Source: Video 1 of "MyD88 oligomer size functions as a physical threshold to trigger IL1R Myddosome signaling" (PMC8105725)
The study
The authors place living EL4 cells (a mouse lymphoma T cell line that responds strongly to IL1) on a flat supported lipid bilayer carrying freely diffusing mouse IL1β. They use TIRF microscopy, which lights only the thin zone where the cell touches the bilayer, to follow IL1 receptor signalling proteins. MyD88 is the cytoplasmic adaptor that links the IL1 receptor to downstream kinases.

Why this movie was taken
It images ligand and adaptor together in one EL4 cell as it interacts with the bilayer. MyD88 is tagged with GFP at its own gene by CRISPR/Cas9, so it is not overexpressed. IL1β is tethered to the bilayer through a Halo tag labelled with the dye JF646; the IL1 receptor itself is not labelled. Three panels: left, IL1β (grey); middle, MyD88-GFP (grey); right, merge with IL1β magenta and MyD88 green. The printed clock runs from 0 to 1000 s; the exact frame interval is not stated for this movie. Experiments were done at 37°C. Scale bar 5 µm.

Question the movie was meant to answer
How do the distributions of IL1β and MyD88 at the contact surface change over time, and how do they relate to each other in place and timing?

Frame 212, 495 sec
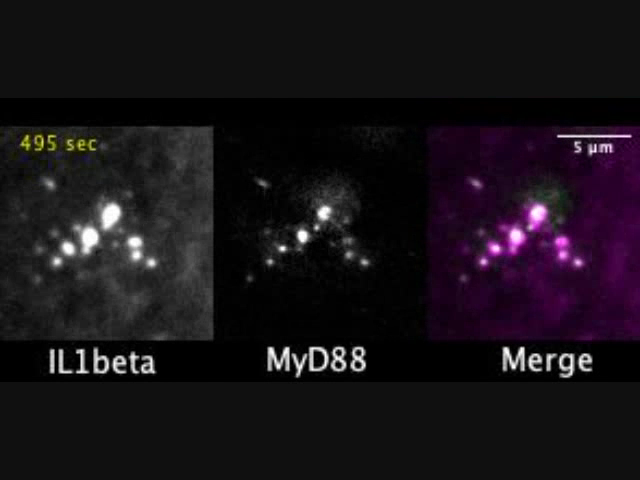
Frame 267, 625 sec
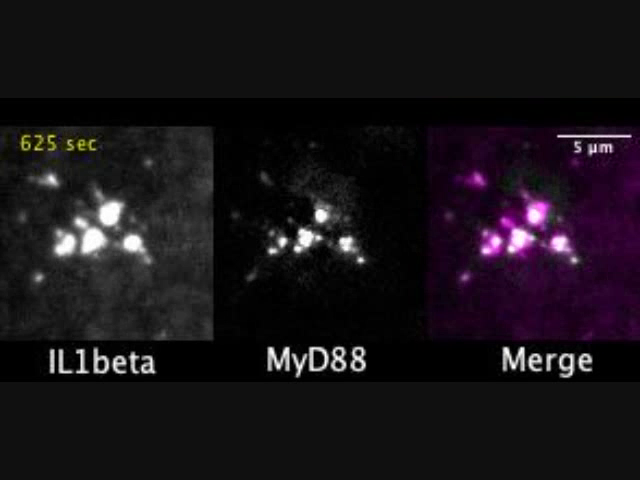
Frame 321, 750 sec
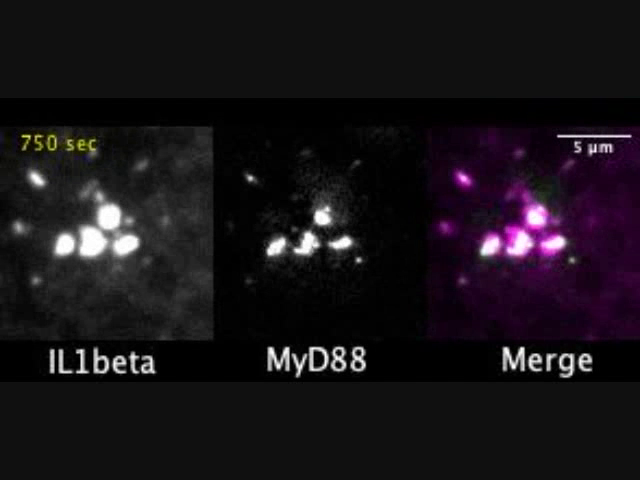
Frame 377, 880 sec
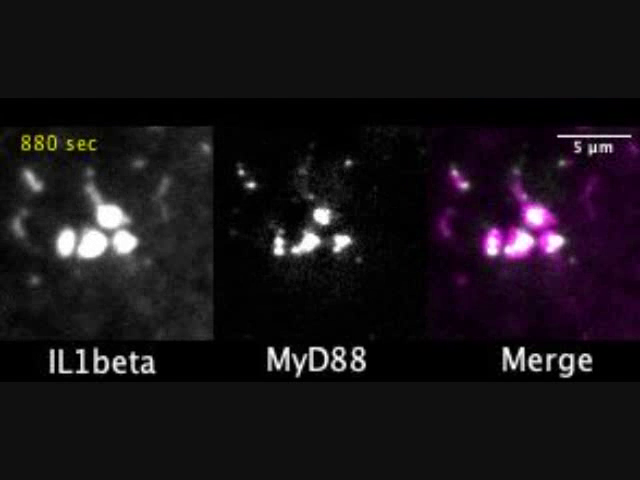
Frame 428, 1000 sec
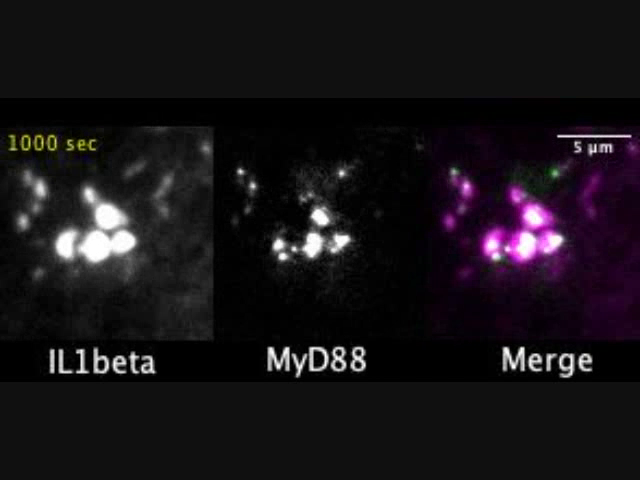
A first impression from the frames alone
A MyD88 spot stays put while most of its local ligand moves inward: an orphan assembly or left-behind membrane. Seen: a MyD88-dominated spot at the arm's outer end holds its place from roughly 600 s. Its IL1β falls to about a quarter as the cluster joins its inner neighbour (705-730 s); the spot dims to under half by 880 s and is gone by about 980 s. Inference: Myddosomes may uncouple from ligand-bound receptors and persist for minutes, be held by cortex or a vesicle, or lie in a membrane remnant or retraction-fibre fragment left as the arm retracts. The last idea would mean the cell sheds signalling assemblies. Dim residual ligand could still hold it.

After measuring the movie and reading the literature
MyD88 spot outlasts most of its IL1β
At one spot in one T cell, a compact MyD88 assembly that formed on an IL1β cluster stayed in place for several minutes after most of the ligand there had gone, with a faint ligand remnant still beneath it.

The tests that would settle the mechanism could not be run: the receptor is unlabelled, there is no membrane marker, and no other movie carries ligand. What follows is one lasting event among four traced peripheral spots in one cell.

IL1β tethered to a bilayer gathers under the T cell, and MyD88 assembles on the clusters. At the outer end of the lower-right arm this begins normally: ligand is present from about 390 s, MyD88 from 455-475 s. Then the two part. Between 470-525 s and 735-800 s, control-subtracted ligand at the MyD88 position falls from 147 to 29, while MyD88 goes 125, 192, 140, 99. The ligand:MyD88 ratio drops from 0.90 to 0.28, against 0.69 for other peripheral detections. The spot stays within about 0.1 µm until 850 s and has faded by 950-1000 s.

The first reader's account needs correcting. Ligand was falling by about 530 s. What visibly joined the patch at 715-725 s was an IL1β-rich, MyD88-poor bridge 0.5-0.7 µm inside the spot; whether it carried the spot's own ligand cannot be told. The spot is not ligand-free: a dim IL1β focus remains until about 900 s.

Several measurements weaken the 'orphan' idea. Residual ligand stays near 30 while MyD88 falls from 99 to 51, and the ratio rises to 0.49 after 850 s. Field IL1β also declines, though much less. The top-right spot is ligand-poor but loses none; the bottom-left spot loses MyD88 first. Only the top-left spot adds support: ligand drops to 29 at 940 s and returns by 950-960 s with MyD88 unchanged, once.

Artefact is unlikely: registration error is about 1.5 px at most, the spot has a birth time, neighbouring ligand clusters stay bright, and the bottom-left reversal rules out a channel-wide effect.

The preferred reading is that a slowly exchanging Myddosome (source Fig. 5) outlasted most of its nucleating cluster. A close rival is that it was always held by the remnant and only excess ligand left. A shed membrane fragment is less likely, because MyD88 haze adjoins the site, but not excluded.

The source reports ligand-first assembly; its Fig. 2C traces of this cell do not show ligand loss under lasting MyD88. Figs 1B, 3F and S3F were not opened. TLR4 work inferred transient receptor association indirectly (PMC5825206). What is new is one two-channel trace of ligand loss under a persisting MyD88 spot, of moderate interest until repeated.

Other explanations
1. No uncoupling: the Myddosome was always held by a small receptor cluster that remained, and only excess MyD88-free ligand/receptor left. About 33%. For: residual co-located IL1β, flat while MyD88 fades; MyD88-poor bridge. Against: nothing decisive.
2. Membrane remnant or retraction-fibre tip. About 12%. For: spots sit at outer ends of radial IL1β streaks and the gap to the patch clears. Against: diffuse MyD88 haze lies around or next to the spot at 740-825 s and beside it at 925-1000 s; the spot fades in place. No membrane label, so not excluded.
3. Endosome or vesicle above the membrane. About 5%. For: gradual MyD88 dimming. Against: minutes of near-fixed position; ligand is tethered to the bilayer. No endosome marker.
4. Artefact (misregistration, bleaching, display scaling, static particle). About 5%. For: field IL1β background falls from 32 to 23 between 600 and 850 s (bleaching and depletion not separated), values are compressed 8-bit display units, and central patches saturate. Against: the local loss is far larger than the field decline; neighbouring clusters stay bright; registration error is under 1.5 px versus 7-10 px bridge offsets; the spot has a birth time; the bottom-left spot loses MyD88 (71 to 15) while keeping IL1β (61 to 68) at 650-770 s. MyD88 bleaching of the target is not excluded: the top-right spot holds 106-161 for 220 s but may be gaining MyD88.

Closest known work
Nearest opened: PMC5825206 (passages read), TLR4 in macrophages. It infers from stoichiometry and short lifetimes that MyDDosomes associate only transiently with the receptor and dissociate quickly. Same: adaptor assembly uncoupled from receptor. What is left as new: a time-resolved, two-channel trace at one IL1 spot, with ligand lost under a persisting MyD88 assembly; uncoupling from the receptor itself remains inferred here too.
PMC10561168 (passages read), same EL4/bilayer system: Myddosome clustering and NF-kB signalosome; no ligand-poor Myddosome in the passages returned.
PMC8105725 (source, passages read): stable, slowly exchanging Myddosomes.
Not opened, abstract openings only: PMC6748831 and PMC11473597 (synaptic ectosomes, migrasomes); PMC6166714, PMC11168745, PMC13687090, on Myddosome assembly. The search was limited to openly licensed papers.

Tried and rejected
Repeated video frames: one frame per 5 s image used. Patch bleed-through: subtracted with equal-distance controls. Channel shift: too small. Static particle: excluded by dated appearance. The top-right spot was first counted as a repeat; dropped, because its ligand does not fall (44 at 780 s, 43 at 1000 s). The all-peripheral ratio list includes saturated patch edges, so its low values were not counted as cases. The automatic IL1β peak finder jumped to the bridge at 640-715 s, so the kymograph was used. The bottom-left track is not used after about 790 s, where it wanders. Repeats in V2, V3, V4, V6: no ligand channel.

